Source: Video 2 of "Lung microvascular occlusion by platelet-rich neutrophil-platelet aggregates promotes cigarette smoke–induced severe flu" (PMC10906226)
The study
The authors expose mice (C57BL/6J males) to cigarette smoke or room air for 4 weeks, then give intranasal influenza A virus or sterile PBS (vehicle), and image the lung of live, anaesthetised, ventilated mice by multiphoton intravital microscopy to study neutrophils, platelets and blood flow.

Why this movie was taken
It is the room air plus vehicle control (no smoke, no virus), imaged at day 4 after inoculation. Single panel, one 2D field of the exposed left lung. Purple: FITC-dextran in the blood, marking the microcirculation. Red: neutrophils (AF546 anti-Ly6G). Green: platelets (V450 anti-CD49b). Colours are pseudocoloured or enhanced. Erythrocytes are unlabelled and appear as dark cells within the purple vessels; air spaces carry no label of their own. The printed clock runs from 0.0 to 2.0 min over 112 frames. The scale bar is unlabelled; the matching figure gives 50 µm.

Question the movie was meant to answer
How do blood cells behave in the lung microcirculation of a control mouse, and what is the state of blood flow there?

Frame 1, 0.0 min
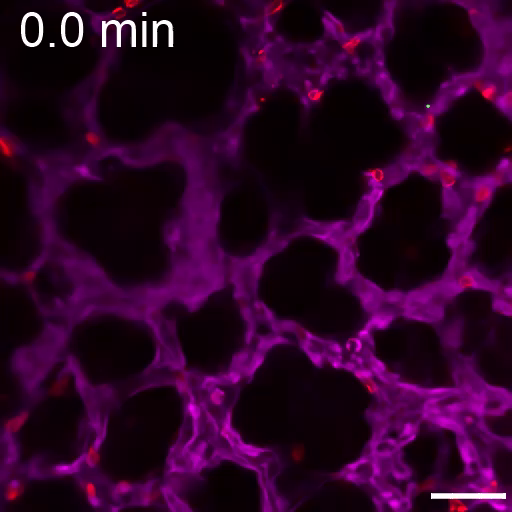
The gas-exchange surface of a living mouse lung fills this field: dark, air-filled alveoli, mostly about 40-80 µm across, separated by thin walls packed with capillaries. A broader vessel, roughly 25-30 µm wide, runs between the alveoli and joins this network; whether it feeds or drains the capillaries cannot be told without flow direction. Lung capillaries are often narrower than a neutrophil, so neutrophils must deform to pass. Even healthy lungs therefore hold a marginated pool of slow or paused neutrophils, while the more flexible erythrocytes slip through or detour along parallel segments. The movie tests whether that traffic stays open without smoke or virus.

At this moment the barrier looks intact, with FITC-dextran filling the vessels and leaving the air spaces dark. A few dozen Ly6G-positive neutrophils sit mostly singly in the alveolar walls, several as rings because the antibody coats their surface. They form no large clusters, which fits a resting pool better than inflammatory recruitment. Platelet signal is limited to one speck near a neutrophil at a wall junction, with no visible aggregate. Dextran in the broad vessel is smooth, probably because fast erythrocytes blur, but one frame shows only that plasma has reached these vessels; flow must be judged from cell displacement.

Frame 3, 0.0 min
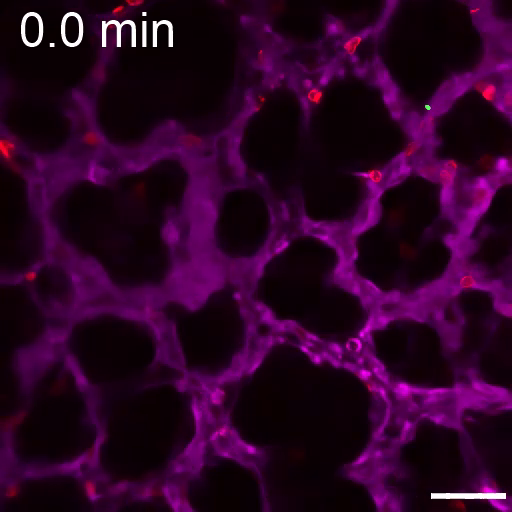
Neutrophils are showing two behaviours in the same open network: some are held while others pass through quickly. Over about two seconds, several round Ly6G-positive cells keep their places in the alveolar walls, as expected of a marginated pool. In a wall between the lower alveoli, by contrast, a wedge-shaped neutrophil appears about one second in and is gone by the next, although a round cell nearby stays put. That cell was probably carried through by flow, since a focal shift would be expected to affect both.

The platelet speck also stays where it was. It looks slightly larger, but so small a change could be focus, so it is not evidence of a growing aggregate. The neutrophil beside it fades, giving no sign of a stable pair.

Dark gaps in the capillary dextran rearrange, consistent with moving erythrocytes. Ventilation probably shifts the plane as well, especially where the lower capillary mesh changes shape, so this alone does not measure flow.

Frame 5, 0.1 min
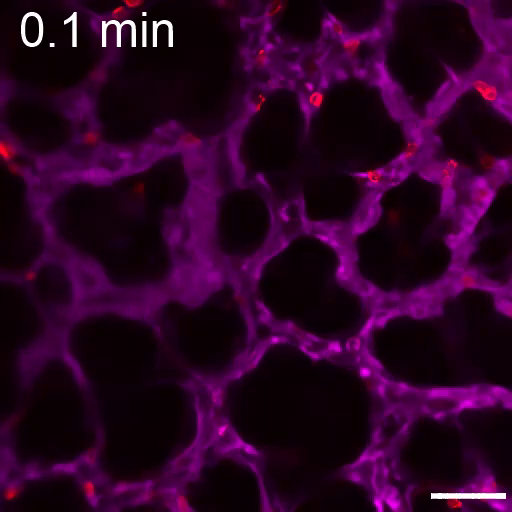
The capillary bed keeps most of its marginated neutrophils while the only visible platelet slips from view. Over about two seconds, several round Ly6G-positive cells keep their places along the alveolar walls, so these cells are held for at least several seconds, probably by tight fit or weak adhesion. The neutrophil in the upper right vessel wall now looks longer. It may be deforming to fit its segment, but a different optical slice through it, or a second cell beside it, would look the same.

The platelet speck shrinks and then disappears in the same second or two that nearby walls change outline. Loss of focus is therefore at least as likely as detachment into flow, and its disappearance does not show how long it paused. No aggregate is left behind.

Erythrocyte-sized gaps in the dextran keep rearranging, which favours continued flow. The wall between two right-hand alveoli fades and the broad channel below narrows, most likely because ventilation moves the tissue through focus; this is not evidence of lost perfusion.

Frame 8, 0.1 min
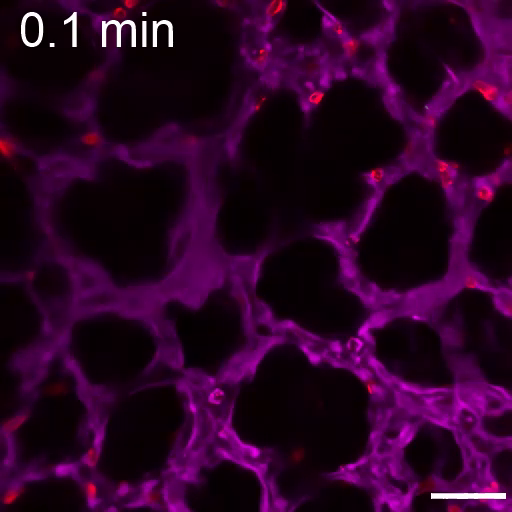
The lung is mainly moving through the focal plane here, while its marginated neutrophils stay with their wall segments. Over about three seconds, a perfused wall emerges between two right-hand alveoli, while walls around the small central alveolus fade. Such opposite changes fit ventilation better than vessels opening or closing, and support the earlier reading that a faded wall had not lost perfusion.

Several Ly6G-positive cells remain beside the upper alveoli through this shift, so they are probably held there. The neutrophil that sharpens into a ring in the right-hand wall was already faintly visible, so it came into focus rather than arriving. Two round cells in the lower walls carry only weak Ly6G signal within dextran-bright rims; they could be off-focus neutrophils or other leukocytes.

The platelet is back in the wall between the upper right alveoli, within about a micrometre of where it was lost, and dims again a second later as the tissue shifts. It probably never left: a single arrested platelet passing in and out of the optical slice, with no aggregate.

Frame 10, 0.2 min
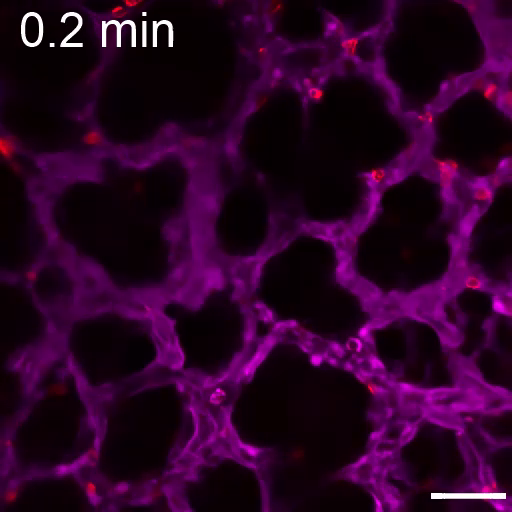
The capillaries are still holding most of their neutrophils, and the platelet keeps its one site. The platelet that had faded in the upper right wall is bright again a second later, about ten micrometres from a Ly6G-positive cell, then gone by the next frame. It has now been lost and recovered twice at the same spot while breathing moves the tissue, so its latest disappearance is more likely a change of optical slice than release into flow. The neighbouring neutrophil stays, and without stable close contact the two give no sign of a pair. No aggregate forms.

Ventilation continues to shift the tissue: the small central alveolus regains clear walls, and a weak neutrophil below the right-hand wall segment is lost as that wall broadens, so its loss need not mean it moved on. The two round cells with dextran-bright rims hold their positions, as trapped leukocytes would. Erythrocyte-sized gaps change again in open capillaries, but flow speed cannot be read from them.

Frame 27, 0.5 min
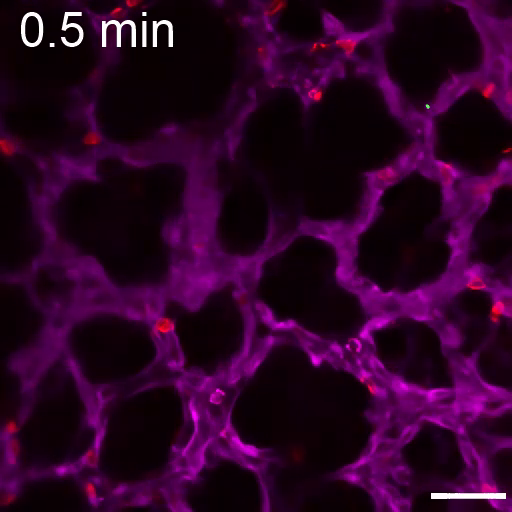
The capillary bed is trading neutrophils: new cells lodge and others leave while the network stays filled. A Ly6G-positive neutrophil appears at 0.2 min where the broad vessel meets the wall between two lower left alveoli, which was in focus and empty a few seconds before. It moves about 10 µm into the wall over a second or two and then stops. Its signal weakens as breathing moves that wall and returns at the same spot, so it arrived from the broad-vessel side and has been held for about 15 seconds. Another neutrophil lodges in the far right alveolar wall at 0.3 min, appearing within one second and staying through the next breath.

Meanwhile, the neutrophil at the upper right wall junction is no longer seen, although the wall remains in view, so it has probably moved on. The two round cells with dextran-bright rims have held their places for almost half a minute.

The upper right platelet still dims and returns with ventilation at its site. It remains a single speck, without a visible aggregate. Erythrocyte-sized gaps still rearrange in the lower capillaries, consistent with continued perfusion.

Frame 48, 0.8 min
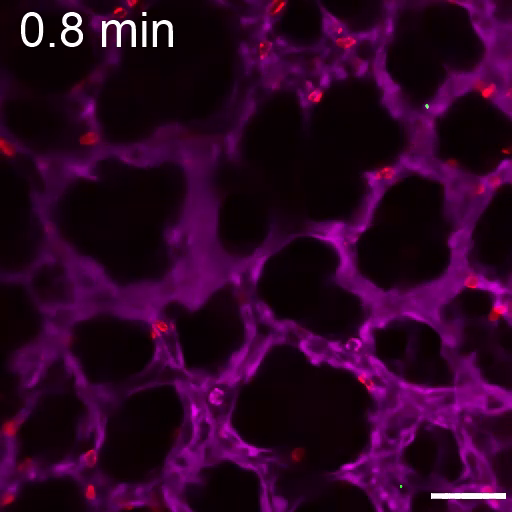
The capillary bed is now mostly holding its cells, but one held neutrophil is slowly crawling. The elongated neutrophil beside the large lower alveolus, fixed until about 0.5 min, draws out from about 12 to 15 µm and its centre creeps about 4 µm along the wall in some twenty seconds, although the surrounding capillaries keep their places. That slow, steady change suggests active movement or squeezing, though a second cell lodging beside it could look similar. In healthy mouse lung, marginated neutrophils are known to tether, arrest and crawl a few micrometres (PMC7683517).

The Ly6G-positive neutrophil that lodged in the lower left wall about half a minute ago is still there, although its signal now looks split rather than compact. It may be changing shape, or breathing may have exposed a different slice. A small Ly6G signal has also lodged at the upper end of the broad vessel. The two dextran-rimmed cells have held for about 50 seconds, favouring retention over slow transit.

The upper right platelet keeps reappearing at the same site without growing. A second speck in the lower right capillaries is too brief to call arrest. A weak round signal persists inside the large lower alveolus. It could be an autofluorescent alveolar macrophage or an out-of-focus neutrophil, so it does not establish emigration. The network stays dextran-filled, and shifting gaps remain consistent with flow around the held cells.

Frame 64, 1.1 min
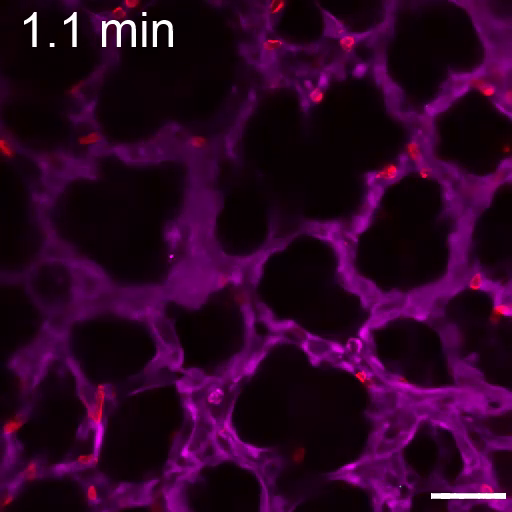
The capillary bed releases held neutrophils, showing that the pool is still exchanging. The Ly6G-positive cell that lodged in the lower left wall for about 50 seconds stretches along the wall, away from the broad vessel, then is gone within a second although its wall stays in view. In that same second, a neutrophil appears about 50 µm away in the next wall down and then draws out into a long, thin shape. It is probably the same cell carried onward, but the path between was not captured.

The Ly6G signal held at the upper end of the broad vessel for about 30 seconds also gives way. A larger ring-shaped neutrophil replaces it, shifts roughly 10-15 µm toward the adjoining wall over about three seconds, then slows almost to a stop. This is probably the held cell pulled free, and it moves far more slowly than free flow, which fits adhesion or tight passage.

The neutrophil beside the large lower alveolus creeps a further 3 µm or so along its wall. The two dextran-rimmed cells have now held for about a minute. The lower right speck recurs at one site over about 17 seconds, so it may be a second arrested platelet. Neither speck grows into an aggregate, and the network remains dextran-filled.

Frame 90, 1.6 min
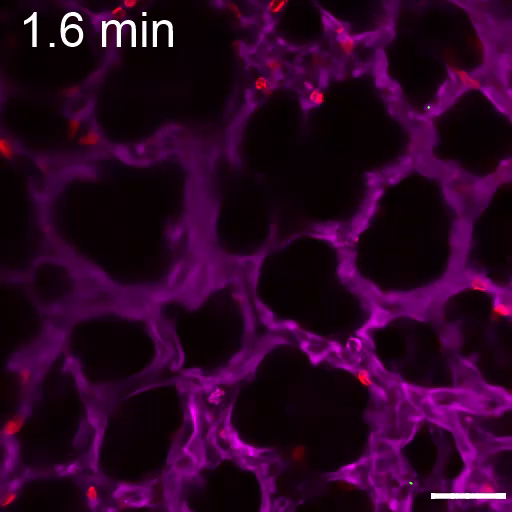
The capillary bed keeps exchanging neutrophils without becoming congested, and one cell shows the path from hold to flow. A Ly6G-positive neutrophil pauses for about eight seconds at the lower end of the broad vessel, then at 1.3 min moves off through the wall toward the lower capillaries. Its successive steps of about 16, 39 and 27 µm in roughly one second each carry it away from the broad vessel before it is lost, which suggests that this vessel feeds the capillaries. The drawn-out neutrophil in the lower left wall has also gone.

About three Ly6G-positive cells near the junction of two right-hand alveoli have largely cleared; the wall is still dextran-filled, and only weak Ly6G signal returns there during breathing. Meanwhile, a round neutrophil appears in the upper central capillaries at about 1.5 min and holds its place for about eight seconds, so it has probably lodged.

In the upper right vessel wall, a neutrophil shows a profile about 20 µm long once per breath, as it has from the start, so this is a long cell cut by a moving optical slice and not a new deformation. The two dextran-rimmed cells have now stayed for about a minute and a half.

The upper right platelet remains single. The lower right speck keeps its site, and other specks appear 7-10 µm away, so a few platelets may pause there separately. None forms an aggregate, and the shifting gaps still favour open flow.

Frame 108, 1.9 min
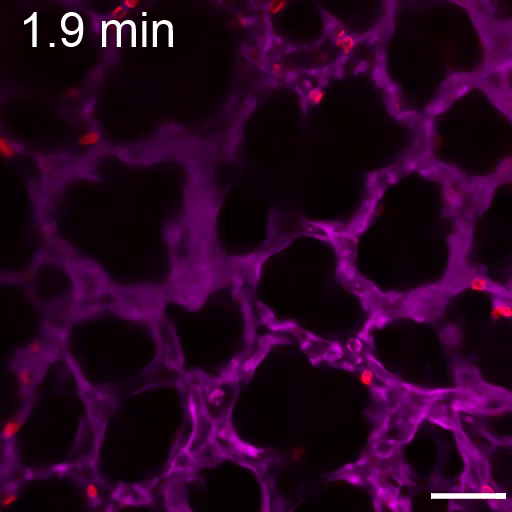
The capillary bed ends much as it began: perfused, with individual cells pausing, arriving and leaving. The round neutrophil that lodged in the upper central capillaries has gone by about 1.8 min, after a stop of about 15 seconds, while the neutrophil a few tens of micrometres away stays, so it probably resumed transit. The long cell in the upper right vessel wall, held there for at least the first 1.6 min, is also absent although that wall is in focus, consistent with onward passage after a long stay. In exchange, one neutrophil lodges in the right-hand alveolar wall at about 1.7 min and another near the upper right wall junction at about 1.8 min, and both return at their places through later breaths.

In the broad vessel between two right-hand alveoli, another Ly6G-positive cell appears for only about a second while neighbours stay in view, suggesting flow still carries some neutrophils quickly. The two dextran-rimmed cells remain after nearly two minutes, yet the vessels around them stay filled with dextran and show no obvious fixed plug.

The upper right platelet keeps its site. In the lower right capillaries two specks about 7 µm apart now show together, each recurring at its own place, so they are probably two separate platelets. Neither site builds a visible aggregate.

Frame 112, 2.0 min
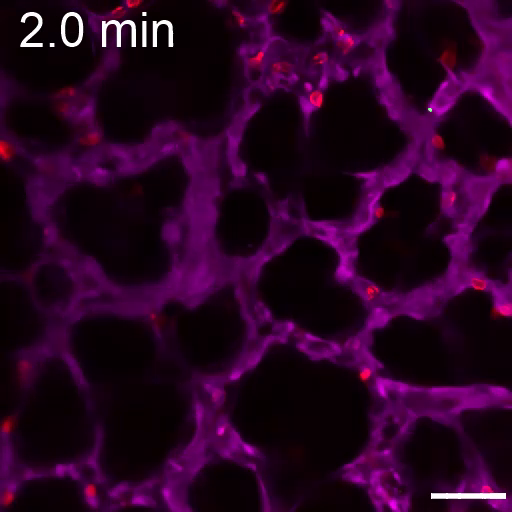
A neutrophil is now caught travelling and then slowing, the reverse of the releases seen earlier. A Ly6G-positive cell appears in the broad vessel between two right-hand alveoli, advances about 10-13 µm per second for two steps, then barely moves over the last second where the vessel meets a narrower alveolar wall. If this is one cell, it travelled toward the capillaries, hinting that this vessel feeds them, though one cell cannot settle that. It goes from round to ragged as it stops, perhaps deforming or adhering at the entrance; focus could add to this. One second is too short to call arrest.

In the lower left wall, another neutrophil appears and stays for the last two seconds in the same segment that held one for 50 seconds before, although the wall was in focus and empty just earlier. This may be a narrow place where neutrophils tend to stop.

The extra neutrophils in the upper central capillaries emerge together as breathing exposes more of that bed, so they need not be arrivals. The same shift probably dims the two dextran-rimmed cells. The upper right platelet returns at its site, still single, and the network ends dextran-filled without visible aggregates.

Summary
The capillaries lining the alveoli carry plasma and erythrocytes while holding a changing pool of neutrophils, whose size and stiffness make them pause in narrow segments. FITC-dextran fills the walls and leaves the air spaces dark throughout 0.0-2.0 min, so the barrier looks intact. Several Ly6G-positive cells keep their places for much of the movie; others cross in a second or two (0.0, 1.8 min).

The kymograph follows one cell fully. It enters the lower left wall from the broad-vessel side at about 0.2 min, stays for roughly 50 seconds, then leaves further along the wall at about 1.1 min; another stops in the same segment at 2.0 min. A second neutrophil pauses about eight seconds at the end of the broad vessel, then travels away through the wall at about 1.3 min in one-second steps of some 15-40 µm. A third, beside the large lower alveolus, creeps about 8 µm between 0.5 and 1.1 min.

A platelet recurs at one upper right site throughout, and two specks about 7 µm apart recur later at lower right; none grows. Vessels dim and return every nine seconds or so, which I attribute to ventilation sampled about once per second rather than interrupted perfusion.

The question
Partly. In this control lung, neutrophils are mostly single and either pass quickly, pause for seconds to more than a minute, or stay throughout, without large clusters. This fits resting lung in other work, where neutrophil transit through the capillaries takes from seconds to many minutes (PMC7683517). The 0.2-1.1 min sequence and the kymograph show lodging and release; 1.6 min shows a cleared wall that is still filled. Platelets are sparse and form no visible aggregate (0.5, 1.6, 2.0 min).

Flow appears open: cells travel and clear, erythrocyte-sized gaps rearrange, and I saw no fixed plug. Dextran filling alone would not prove this. Blood flow speed is not measured, because erythrocytes move too far between frames and ventilation shifts the plane; the neutrophil steps at 1.3 min describe one cell only. One field also cannot represent all control mice.

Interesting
1. Two neutrophils pass from the broad vessel into alveolar walls (0.2 and 1.3 min), and each later moves on away from it. This suggests that the vessel feeds these walls and that stops are catch-and-release, while the creeping cell suggests that some held cells also crawl. I am sure of the holds and fairly sure of the direction. Tracking fluorescent erythrocytes at high frame rate would confirm direction. β2 integrin is reported not to be needed for neutrophil margination in resting mouse lung (PMC7683517), so blocking actin remodelling as well as integrins would help separate tight fit, adhesion and crawling.

2. Two round cells with dextran-bright rims and weak Ly6G stay nearly two minutes. They could be monocytes, other leukocytes or off-focus neutrophils with a plasma rim, or cells taking up dextran. Retention is fairly certain, identity is not. Z-stacks with Ly6C, CD11b and CD11c labels would test this.

3. A platelet-sized CD49b speck keeps one site for two minutes without recruiting others, possibly a resting platelet on endothelium. Arrest is probable; debris or replacement remains possible. Faster volumetric imaging with CD41 and P-selectin labels would test identity and activation.

